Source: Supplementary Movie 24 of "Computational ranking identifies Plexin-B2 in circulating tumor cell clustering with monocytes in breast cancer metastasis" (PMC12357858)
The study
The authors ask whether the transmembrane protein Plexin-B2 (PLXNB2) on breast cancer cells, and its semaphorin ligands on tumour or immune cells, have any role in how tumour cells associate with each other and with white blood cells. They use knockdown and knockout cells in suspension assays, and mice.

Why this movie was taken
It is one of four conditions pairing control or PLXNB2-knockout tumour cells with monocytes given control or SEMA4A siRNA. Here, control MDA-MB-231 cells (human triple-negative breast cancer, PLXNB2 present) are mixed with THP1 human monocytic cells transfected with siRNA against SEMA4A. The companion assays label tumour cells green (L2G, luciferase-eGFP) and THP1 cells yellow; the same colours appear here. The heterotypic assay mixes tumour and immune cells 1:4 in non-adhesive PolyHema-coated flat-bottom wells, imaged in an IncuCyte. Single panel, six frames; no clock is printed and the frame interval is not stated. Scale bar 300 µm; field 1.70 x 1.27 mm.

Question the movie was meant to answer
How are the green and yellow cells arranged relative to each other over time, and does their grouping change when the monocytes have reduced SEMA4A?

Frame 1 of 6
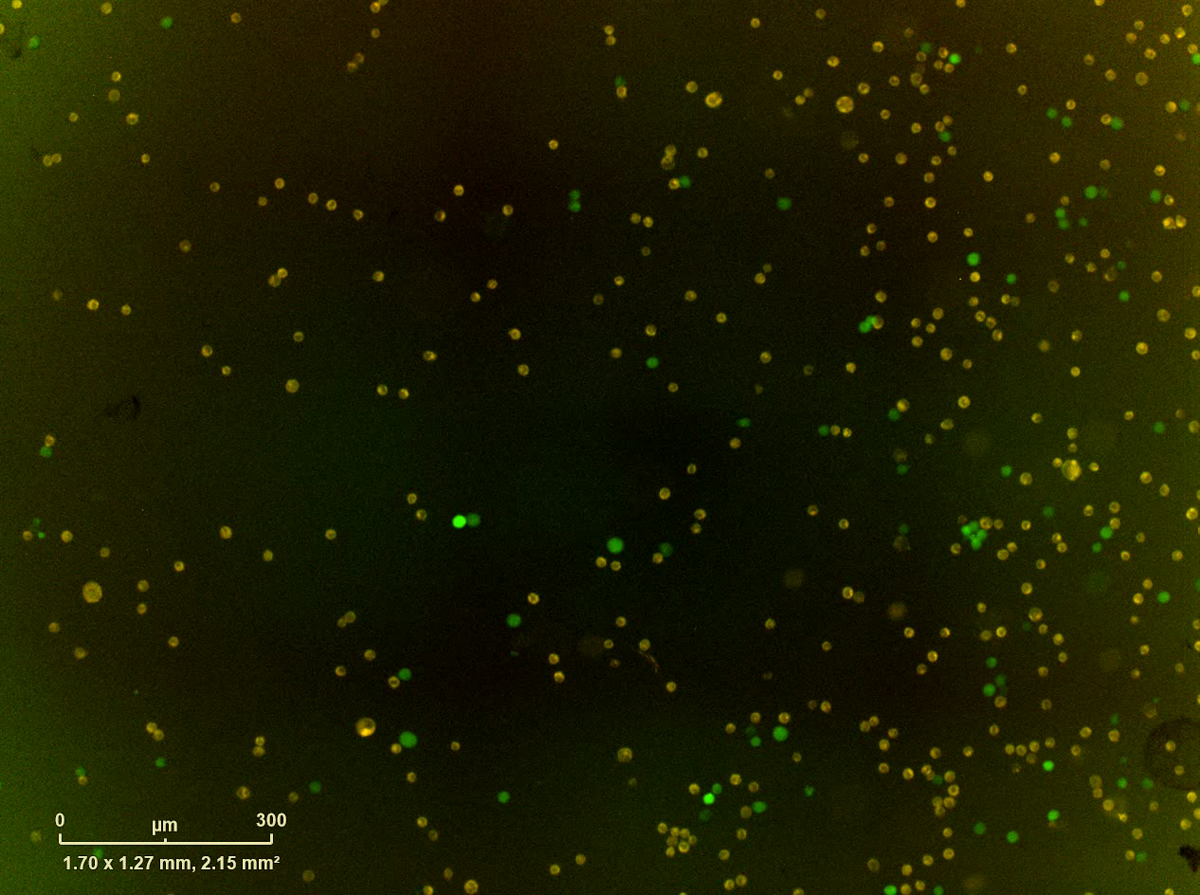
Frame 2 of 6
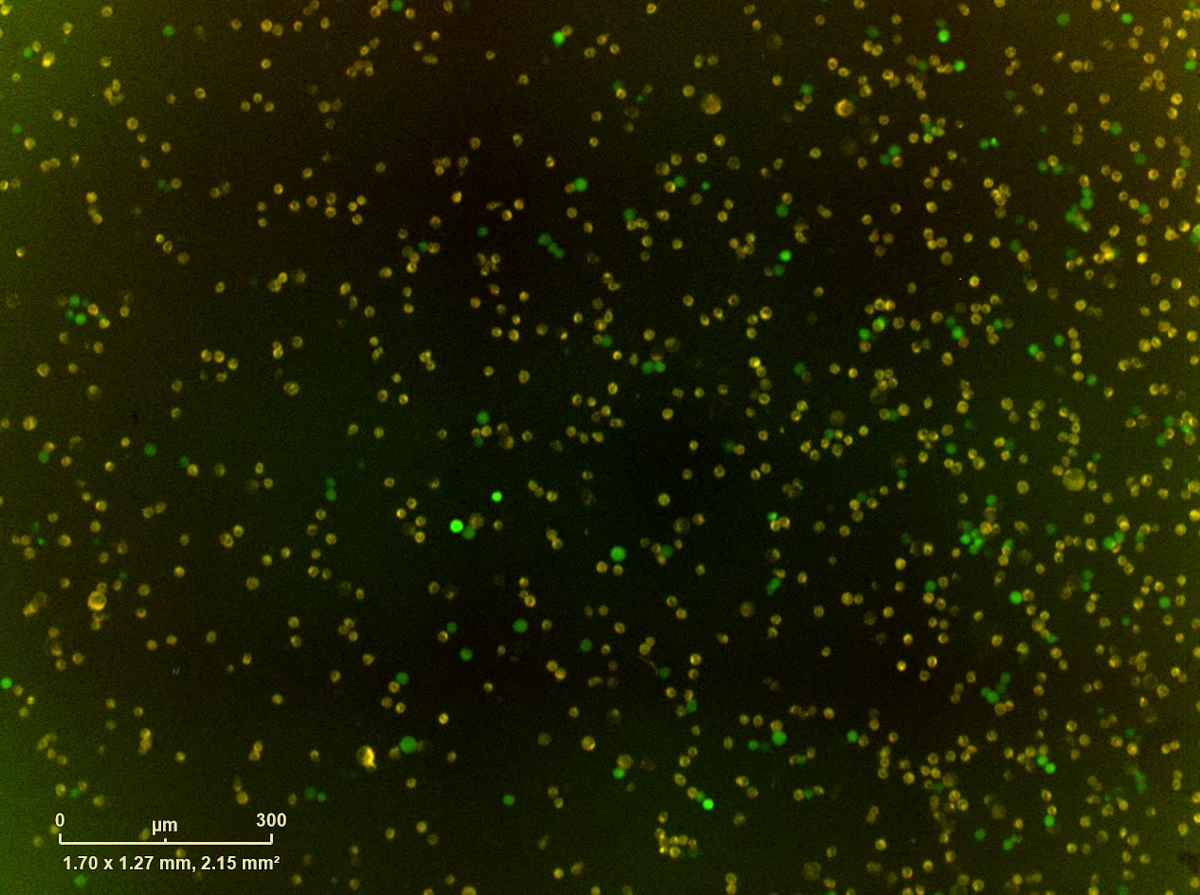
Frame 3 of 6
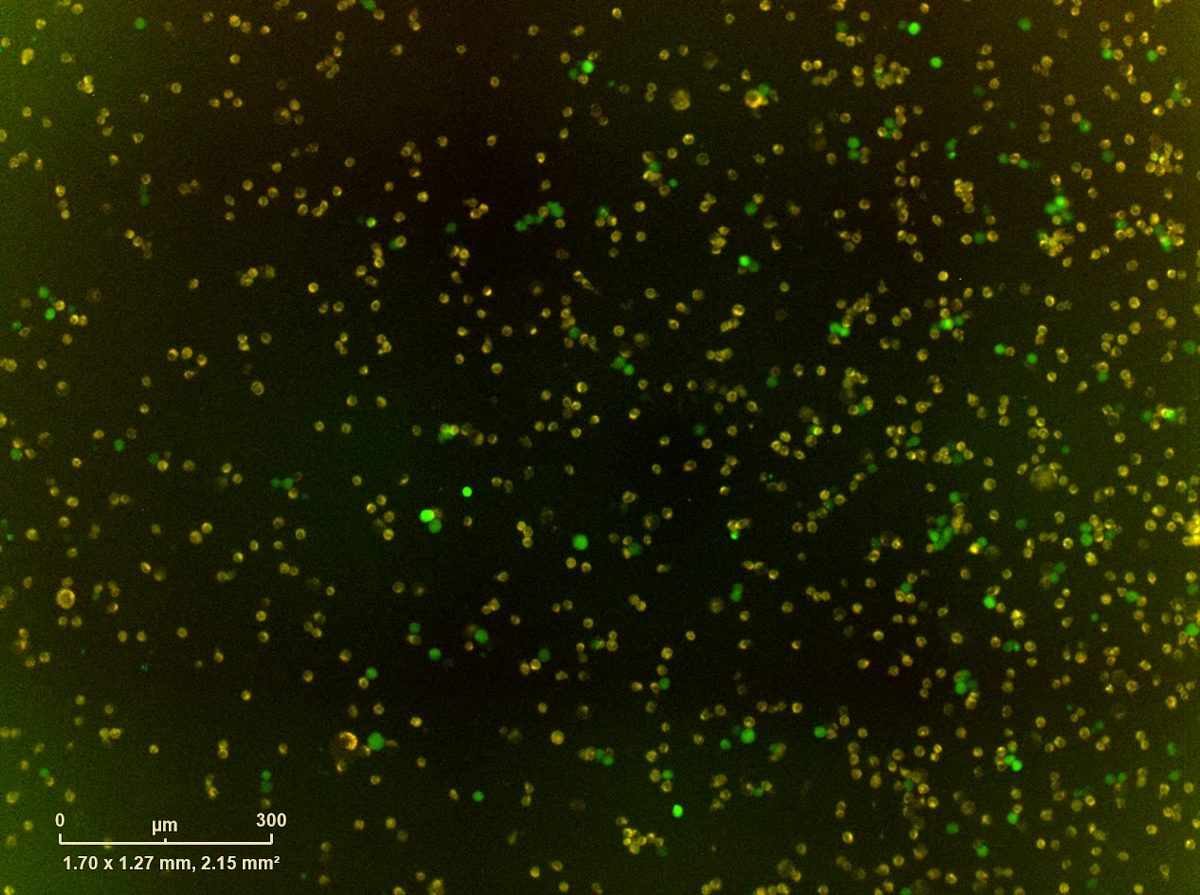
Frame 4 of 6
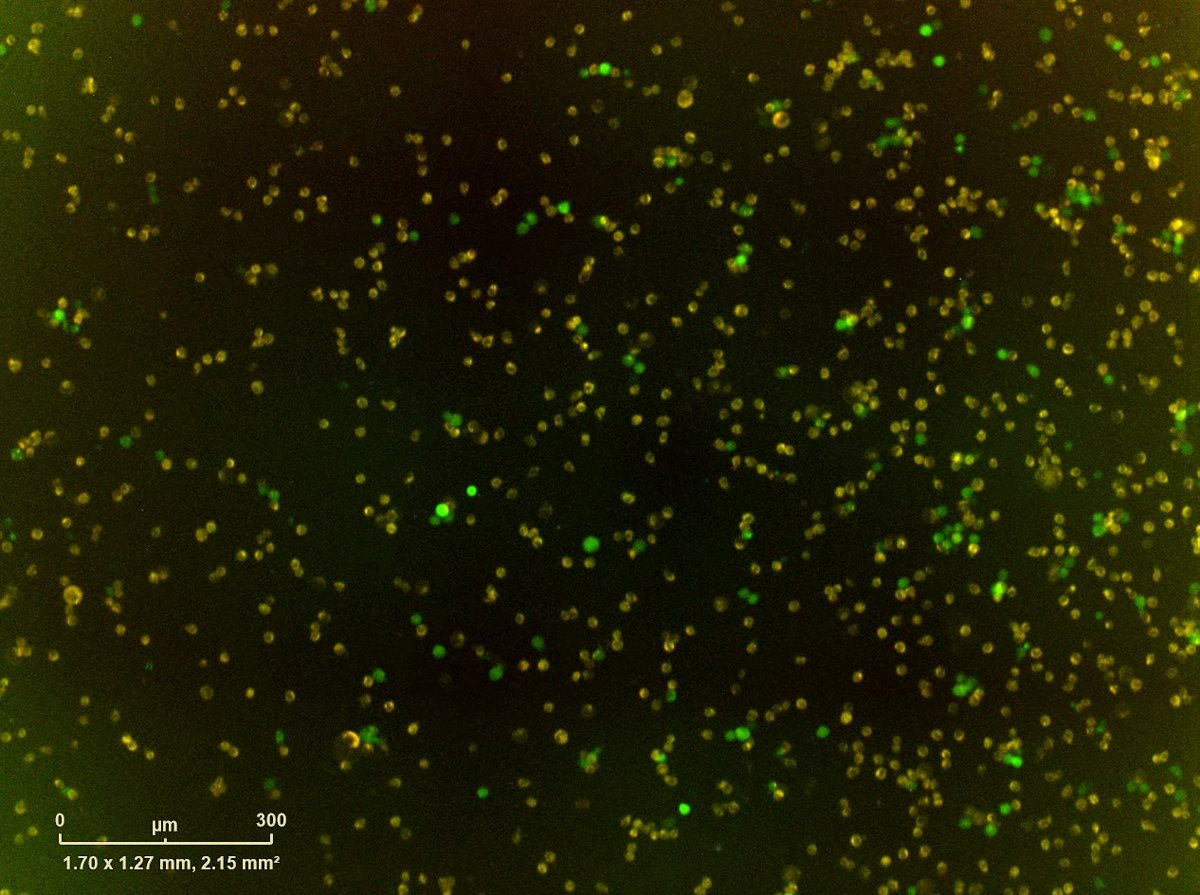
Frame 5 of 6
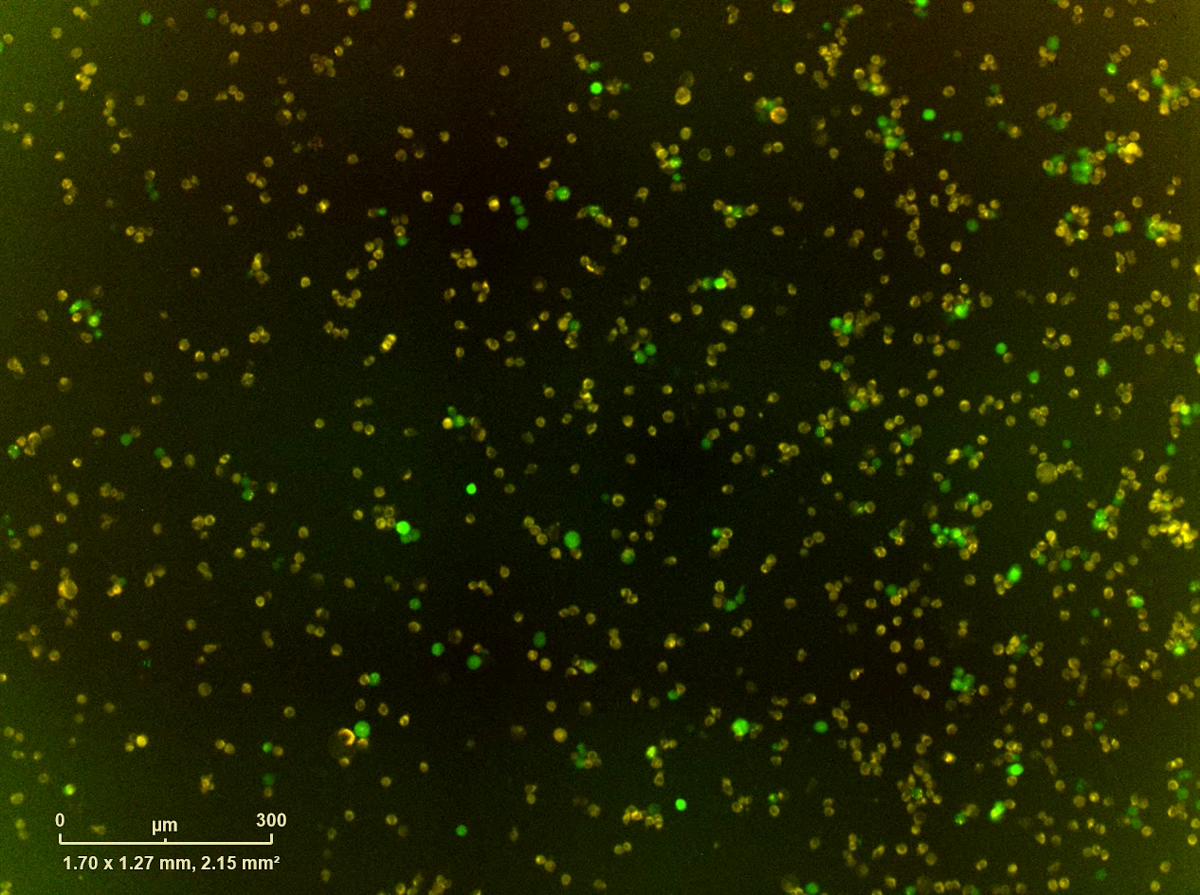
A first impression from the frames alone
Oversized monocyte-label body becomes a bright crescent on a faint disc beside a tumour cell. Seen: a body about 30 µm wide, against about 18 µm for most monocytes, has label concentrated on one side in frame 1. It is very bright in frame 2 and a sharp crescent on a faint larger disc in frames 3-5, and the arrangement then stays stable. Inference: a large vacuole or swelling could push the labelled cytoplasm into a rim. Necrotic or oncotic swelling, lipofection-induced vacuolation, or an engulfed unlabelled body would all look like this. A stable crescent over three frames fits a vacuole or a contained body slightly better than rapid lysis. The frame interval is unknown.

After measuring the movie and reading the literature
An oversized dye-labelled monocyte appears to balloon
One oversized dye-labelled body in the monocyte population gains a pale disc around a bright crescent, most likely a swelling and possibly dying cell, although a second pale cell lying beneath it cannot be excluded, and related bodies occur without tumour-cell contact in other wells.

What cannot be tested comes first: this movie has no z-stack, brightfield or viability dye, so swelling, vacuole and overlap cannot be separated for certain. The case is one body in one movie, over five time points; frame 6 repeats frame 5.

The object is real. A yellow, THP1-label body of 32-34 µm, against an 18 µm median, has its label to one side in frame 1. Between frames 2 and 3 its outline goes from 869 to 1778 µm2, at every threshold tried, and it then stays a bright crescent on a pale disc. The disc extends to one side and is not glare. The 'very bright' frame 2 is a larger bright area, not a higher peak, with peaks at the display ceiling in several frames. The link from frame 1 to frame 2 is probable only, as the body moved 43 µm while neighbours hardly moved.

I first read the steady total label as one cell redistributing its dye. That does not hold as proof. The bright part stays at 23-27 thousand counts, while the rest rises from 8.4 to 16.2 thousand, a net gain of about one ordinary cell; a control large body varied by over 30%. A pale swollen cell beneath the bright one is therefore a serious rival, now about 28%. Against it, no such disc is visible nearby in frame 2, and the pair stays together for three frames.

Oncotic ballooning remains the best reading, about 50%. In Movie 25 (knockout tumour cells, control siRNA) one body with an eccentric cap measures 39-45 µm through five frames, with the nearest tumour-cell centre 43-56 px away. Static look-alikes occur in 3 of 5 other movies; the transition was followed in none. In the focal case the disc also appears before close tumour contact. All three look-alike movies used siRNA-treated THP1 and the two without siRNA had only smaller pale discs, so a transfection effect stays open but unmeasured.

Supplementary Fig. S9b shows PKH26-labelled THP1. PKH26 marks membrane, so the first reader's 'displaced cytoplasm' is better put as dye-rich membrane, assuming the same dye here.

The paper does not describe the event; it plots dead-dye counts of about 300 with THP1 alone (S8g), so some death is expected. Balloons on dying macrophages are known, including persistent ones (PMC10987646). What is left as new is only the setting. One body exceeding the paper's 300-500 µm2 cluster minimum is a small, untested assay caveat.

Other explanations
(1) Two objects, a bright oversized cell plus a pale swollen cell settled on or under it: about 28%, raised after a check. For: net gain of 5.9k counts at frame 3, about one ordinary cell; the bright part is nearly unchanged (23-27k); pale discs occur in these wells; cells were still settling early. Against: they stay together for three frames; no matching free disc nearby in frame 2; a single body with an attached cap exists in Movie 25. Cannot be refuted without z.
(2) Large intracellular vacuole: about 15%. For: the C shape with a dim centre, stability. Against: the disc extends beyond the original outline on one side and is faint and fairly uniform. Not excluded.
(3) Engulfed unlabelled body: about 3%. No engulfment is seen; the GFP tumour cell stays separate; the disc is larger than nearby cells.
(4) Optical artefact: about 2%. Bright sides of ordinary cells share no direction globally (mean resultant 0.05-0.20; up to 0.33 in the small local samples, n = 21-40); the disc is one-sided.
(5) Response specific to SEMA4A loss or tumour contact: about 2%. The measured Movie 25 case has control siRNA, knockout tumour cells and no contact.
Transfection as a predisposing cause is neither shown nor excluded: the larger look-alikes were all in siRNA-treated movies (3 of 3) against 0 of 2 movies without siRNA, which goes with a transfection contribution, but these are unmatched single wells with no rate.

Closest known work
Nearest: PMC10987646 (opened by passages). Macrophages in ferroptosis or pyroptosis form blebs and larger balloons, called characteristic of necrotic death; they persist when NINJ1 is absent. Same: large, persistent balloon on a macrophage-lineage cell. Differs: mouse BMDMs, induced death, DRAQ7 readout, no tumour cells or siRNA. Left as new: only the setting, a single PKH26-type THP1 body in a cluster assay; no new biology.
PMC3513597 (opened by passages): review of oncosis, swelling, blebbing, rupture; no THP1 in the passages read.
PMC13470034 (opened): infected THP-1; swelling terms matched only its references.
PMC8293990 and PMC10711006: abstracts only, pyroptotic astrocyte swelling and lipofection-induced death.

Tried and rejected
Label conservation as proof of one swelling cell: withdrawn; the signal outside the bright part rose 8.4k to 16.2k at frame 3 and a control body varied 30-43k. Frame 6: duplicate. Shared optical direction: not found globally. Glare: rejected by sector profiles. First circle fits (60-73 µm) and totals (55-63k) included neighbours and were replaced. Counts of large or faint discs as rates: rejected because clusters, defocused cells and green cells contaminate the detector, although it did find the target in frames 3-5. Movie 26 body: not usable as a size series, because a fixed centre was measured and it is not centred in frames 1-2; only its look in frames 3-5 is used. Same-movie comparators: (92,592) stayed without a crescent over 5 frames; (1070,470) looked larger and granular from frame 2, not tracked rigorously.

